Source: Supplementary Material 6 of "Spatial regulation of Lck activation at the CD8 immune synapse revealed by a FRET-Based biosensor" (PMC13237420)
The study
The authors put a FRET biosensor of Lck shape, TqLckV2.3 (donor Turquoise, Tq; acceptor mVenus), into mouse OT-I T cell hybridomas and film them meeting CHO cells that display a peptide on H-2Kb. A lower FRET/Tq ratio means a more open Lck, a higher ratio a more closed one; the ratio does not measure enzyme activity directly.

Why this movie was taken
It is part of the live imaging of T cell and CHO cell encounters. The T cell is probably the OT-I CxCP mutant, whose CD8α cannot bind Lck, and the CHO cell probably presents the OVA peptide; the file has no descriptive caption, so both are unsure. Left: Tq fluorescence (cyan) and Cy5-labelled CHO cells (magenta). Right: FRET/Tq ratio in pseudocolour (no colour key in the frames; warm colours are presumably higher) with the same CHO cells. Widefield microscopy, 37 °C. A clock, apparently min:s, reads 07:40 in the last frame; none is visible in the first. The paper counts time from first contact. Frame interval unsure. Scale bar length not given.

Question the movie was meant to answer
Does the FRET/Tq ratio in the T cell change when it meets a CHO cell, and if so where and when?

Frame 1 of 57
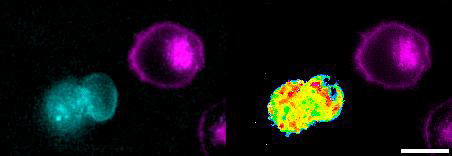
Lck is the kinase that starts T cell receptor signalling. Lipid anchors hold it on the inner face of the plasma membrane, where it switches between a closed form, clamped by its phosphorylated tail (Csk adds that phosphate, CD45 removes it), and an open form that can phosphorylate the receptor's ITAMs and so recruit ZAP-70. Normally CD8 binds the same peptide-loaded H-2Kb as the receptor and brings Lck along through the CxCP motif of its tail. If this is the CxCP mutant, only Lck not bound to CD8 can reach the contact, so the encounter tests whether that free pool changes shape there.

The T cell is still unengaged: a dark gap separates it from the nearest CHO cell, making this the pre-contact baseline. The biosensor outlines the membrane of a rounded lobe facing the CHO cell and also marks internal spots in the blurrier body behind, probably Lck on endosomes or Golgi. The two parts may be one cell with a large protrusion or two overlapping cells. The ratio is mostly intermediate to high and patchy, with no sustained low zone toward the CHO cell, suggesting a mixture of Lck shapes. The low rim and the gap in the ratio map lie where signal is weak or masked, so they are not evidence of open Lck.

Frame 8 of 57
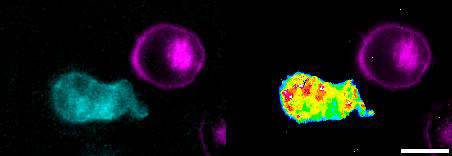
The T cell is now crawling and probing near the CHO cell, but a narrow gap still separates them, so this remains pre-contact behaviour. Its front lobe first puts out a small point, then a broader, faint extension, and finally a thin process that passes beside the CHO cell, while the rear draws forward. Actin polymerisation at the front and myosin contraction behind probably drive this search. The two parts move together and their waist fills in, which favours one cell with a large protrusion over two overlapping cells.

The biosensor ratio becomes uneven before any visible engagement: the front half is mostly intermediate to lower, while high patches persist in the rear. These patches largely overlie a dim, rounded area, probably the nucleus, where weak Tq signal makes the ratio unreliable. The front's lower ratio could mean somewhat more open Lck, but cell thickness and focus also changed, and the new process shows no uniform drop. Peptide recognition need not be involved.

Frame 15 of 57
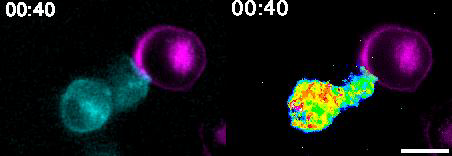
The T cell has made first contact and is spreading over the CHO cell. The clock now starts, putting frames 10 s apart. Its thin process widened into a ruffling front and swung toward the CHO cell. The tip touched at 00:00, and by 00:40 a faint, broad sheet lies along the CHO edge, probably driven by actin. The cell body stays behind as a rounded mass joined by a narrower neck. It has a Lck-rich rim and a bright internal patch, probably Golgi or endosomes, so there is no full synapse yet.

The touching tip shows some high ratio at 00:00 and stays mixed until 00:20. By 00:30 the contact side drops clearly and stays low at 00:40, while the body holds its pre-contact level. Parts of the body with equally dim Tq keep a higher ratio, so weak signal alone does not explain the drop, and free Lck opening near the contact would fit. However, the drop coincides with a new blurred sheet replacing the tip, and the front was already somewhat lower before touch. A contact-triggered change is suggested, not established.

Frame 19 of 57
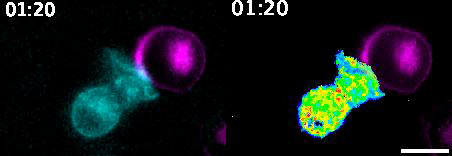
The T cell is turning a narrow touch into a broader attachment. Its front flattens against the CHO cell and extends at both sides: a curled membrane flap appears by 00:50 and fans out, and a pointed edge grows on the opposite side by 01:00 to 01:10. Branched actin probably drives these lamellae and adhesion holds them. The rounded body moves closer, but a neck persists, so the cell has not yet drawn its bulk onto the contact. Lck signal also begins to brighten at the contact from 01:10, through gathered Lck or overlapping membrane. The Lck-rich internal patch now lies more toward the neck, possibly early reorientation of Golgi or endosomes, though cell rotation could look the same.

The contact side fluctuates, dipping at 01:10 and partly recovering at 01:20, but stays below the body in every frame. The front is now as bright as the body, so weak signal no longer explains its lower ratio; a pool of more open Lck near the contact would. The body has fewer high patches at 01:20, which one frame cannot separate from noise or changing focus. The flap's low ratio is unreliable because its signal is weak.

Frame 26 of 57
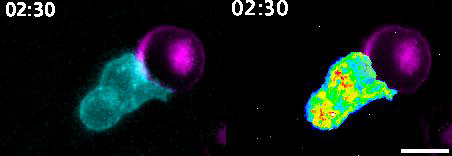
The T cell is now committing its bulk to the CHO cell. Its front broadens and rounds up against the contact, the neck fills in, and the rear body draws closer. The upper flap persists until about 02:00, then is absorbed into the front lobe, while the opposite edge extends along the CHO surface. Probably actin still drives this spreading and myosin pulls up the rear. Lck signal meanwhile builds steadily into a bright patch at the upper contact, its area growing about fivefold between 01:30 and 02:30; gathered Lck or folded membrane could do this. Small Lck-bearing spots, probably endosomes, lie just behind. The rear still keeps a rounded outline, so two overlapping cells are not fully excluded.

The contact keeps a lower ratio than the body in every frame, with high patches behind it. Tq is brighter there than in the body, so weak signal is a poor explanation, and local opening of Lck becomes more plausible. CHO overlap tints part of the zone, however. The body's dip lasted from 01:20 to 01:30: high patches returned by 01:40, so the cell-wide level had not yet clearly moved.

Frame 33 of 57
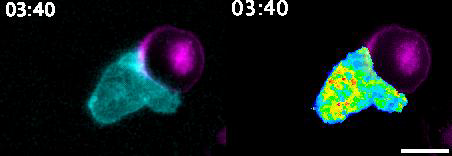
The T cell is now pulling itself into one compact body that cups the CHO cell. The waist between its two rounded parts fades from about 02:50 and is gone by 03:20, which makes one cell much more likely than two overlapping ones. The rear shortens toward the contact, probably by myosin contraction, while the lower process fills from a thin point into a blunt lobe along the CHO cell, probably pushed by actin. The upper front narrows to a wedge against the CHO edge.

The Lck-rich patch behind that upper contact reaches its greatest extent at 02:40 to 02:50, then begins to shrink; it may be membrane folded at the contact, or endosomes and Golgi drawn there. The ratio is clearly lower there than in the body while the patch is largest. This fits a local pool of more open Lck, although newly made biosensor with immature mVenus, or CHO overlap, could also lower it. The lower lobe falls between 02:40 and 03:10, recovers by 03:20 and drops again at 03:40, so it fluctuates rather than joining steadily. The body keeps high patches, but they now cover about a sixth of it, roughly half as much as around first contact: a slow, cell-wide decline is emerging.

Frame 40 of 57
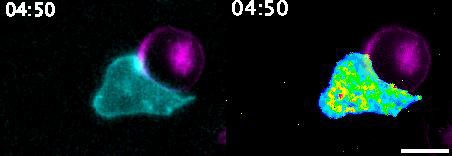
The T cell is extending its grip around the CHO cell while its body settles against it. The notch between body and lower lobe fills in, and the upper wedge broadens into a shoulder. The blunt lower lobe sharpens at 04:20 and by 04:50 sends a pointed process along the CHO edge, probably driven by actin. The Lck-rich patch stays at the upper contact rather than spreading along the whole interface, so Lck remains unevenly distributed.

The lower ratio beside that patch also persists, still fitting a local pool of more open Lck. Elsewhere the lower lobe fluctuates, recovering at 03:50 and 04:20, then turns mostly lower by 04:40. The body's high patches, still extensive at 04:20, thin out through 04:50. This decline spans several frames, unlike the dip at 01:20, so opening may now be reaching beyond the contact. Spreading that changes cell thickness, or mVenus bleaching, could also lower the ratio; later frames must show whether it lasts.

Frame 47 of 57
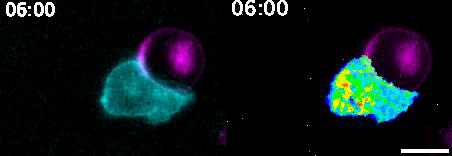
The T cell is reworking its grip rather than extending it further. Its lower process throws out a thin flap at 05:10, which folds away from the CHO cell, thickens into a blunt lobe by 05:30 and shrinks by 06:00, while the tip keeps its hold on the CHO edge. This is probably actin-driven ruffling. The rear draws in and the body rounds up, probably through myosin contraction. The Lck-rich patch at the upper contact shrinks and is largely gone by 06:00, so Lck may be dispersing or being internalised, or folded membrane may be flattening or leaving focus.

The ratio at the upper contact does not stay low as the patch fades: it rises to the body's level at 05:40 to 05:50, then dips again at 06:00. A low ratio there is therefore not a stable feature. The lower lobe is now the lowest region, most strongly at 05:30. It is brighter in Tq than the body, so weak signal does not explain this and locally more open Lck would fit. The body's high patches, which partly overlie the dim probable nucleus, rebound at 05:00, but over the interval its ratio remains below its level at first contact. The slow cell-wide decline continues; opening spreading from the contact and mVenus bleaching both remain possible.

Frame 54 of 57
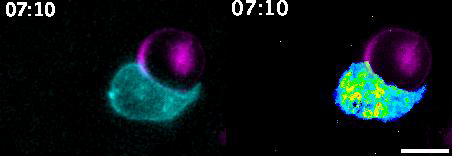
The T cell is smoothing its outline into a cup around the CHO cell. The blunt lobe that had folded away flattens back into the body by about 06:40, the rear draws inward, and by 07:10 the lower process lengthens and curls around the CHO edge. Probably actin pushes this tip while myosin pulls in the rear. A small Lck-rich spot persists at the rear pole, perhaps membrane gathered as that end retracts, and spots appear in the lower lobe from 06:40, probably endosomes. No strong Lck accumulation re-forms at the upper contact.

The lower lobe's ratio partly recovers at 06:10, then is mostly low from 06:20, whereas the middle and upper parts of the interface often stay intermediate. Any pool of more open Lck is therefore concentrated in that lobe rather than spread along the interface. The lobe is bright in Tq, so dim signal is not the reason. The body's high patches fluctuate and then become scarce at 07:10, bringing its ratio close to that of the contact. Its dark hole lies where Tq is dim, so it does not show open Lck.

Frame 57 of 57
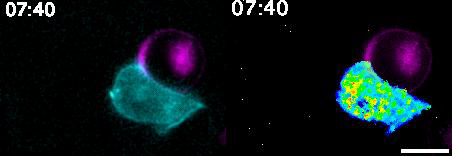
The T cell keeps its broad attachment but lets go with its leading tip. The process that had curled around the CHO edge blunts by 07:20. At 07:30 a faint, thin membrane veil fans out beneath it, and by 07:40 the front ends in two points, the larger aimed away from the CHO cell. Probably actin drives this ruffling and the veil folds or retracts, leaving the Lck-marked edge between the points. The Lck spot at the rear pole persists, and no Lck accumulation re-forms at the contact.

The body's high patches stay sparse, with only a small rebound at 07:40. They now cover under a tenth of it, against about two fifths before contact, so the repeated rebounds rode on a lasting decline. The front-to-rear gradient is weak mainly because the body has fallen toward the contact's level. More open Lck throughout the cell would look like this. However, the body shows no clear change of pace at contact, as mVenus bleaching would predict, and there is no control. Contact-triggered opening of free Lck therefore remains possible but unproven in this single cell.

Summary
Lck starts T cell receptor signalling at the inner plasma membrane, switching between closed and open forms. In this probable CxCP mutant, CD8 cannot carry Lck to the contact, so the biosensor should report free Lck. Such Lck can suffice: OT-I receptor Jurkat cells whose Lck cannot bind coreceptors responded to antigen about as well as those with normal Lck (PMC9810533).

Before contact, the T cell probed toward the CHO cell with a front lobe and then a thin process. It touched at 00:00, spread a broad front by 00:40 and kept its rounded body behind a neck. By 03:20 the neck had filled and the body had moved up, probably through actin spreading and myosin contraction. A Lck-rich patch appeared at the upper contact from 01:10, was largest at 02:40 to 02:50 and was largely gone by 06:00. A lower lobe repeatedly extended, ruffled and partly withdrew along the CHO edge. At 07:40 the cell was still broadly attached, but its leading tip had turned away. The ratio fell first at the contact and more slowly in the body.

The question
The movie answers this partly. The ratio drops at the contact by 00:30, while the body stays near its pre-contact level (frames 14 and 15), and remains lower there than in the body for most of the next minutes (frames 19, 26 and 33). From 01:10 the contact is at least as bright in Tq as the body, so dim signal does not explain this. The body declines slowly through frame-to-frame rebounds: high patches cover about two fifths of it before contact, about a sixth at 02:50 to 03:40 and under a tenth at the end (frames 1, 33 and 57). The contact-to-body difference shrinks as a result. More open Lck, first near the contact and then more widely, would fit. However, some front-to-rear difference began before touch, the early drop coincides with a new blurred sheet, and the slow fall shows no clear change of pace at contact. Yellow acceptors are prone to bleaching (PMC5607329), which could cause it. One cell with no control or colour key cannot show that peptide caused either change.

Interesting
The low ratio reaches the contact before the Lck-rich patch is established. Its difference from the body is larger when the patch is large, and at 05:40 to 05:50, with the patch fading, it briefly vanishes. Lck opening might precede and accompany accumulation, but folded membrane or immature biosensor in the patch could look similar. Confidence is high for the patch, low for the link. Confocal imaging with a membrane dye and a FRET-insensitive Lck mutant would test it.

A small Lck-rich spot persists at the pole opposite the contact, clear at 03:40 and 07:40. It could be folded membrane at the retracting rear or a distal-pole complex; a ZAP-70 activity sensor also accumulated at this "antisynapse" in other T cells (PMC2211399). Confidence is high that it exists, low about its identity. Markers for membrane, endosomes and ezrin, with myosin inhibition, would distinguish these.

The CHO cell's label brightens along the side nearer the T cell before they touch, by about a quarter between frames 1 and 9, while the opposite rim later fades. T cell contact therefore did not start it; rolling, tilt or focus change of the CHO cell is more likely. Confidence is moderate. Z-stacks of CHO cells with and without a T cell nearby would test it.

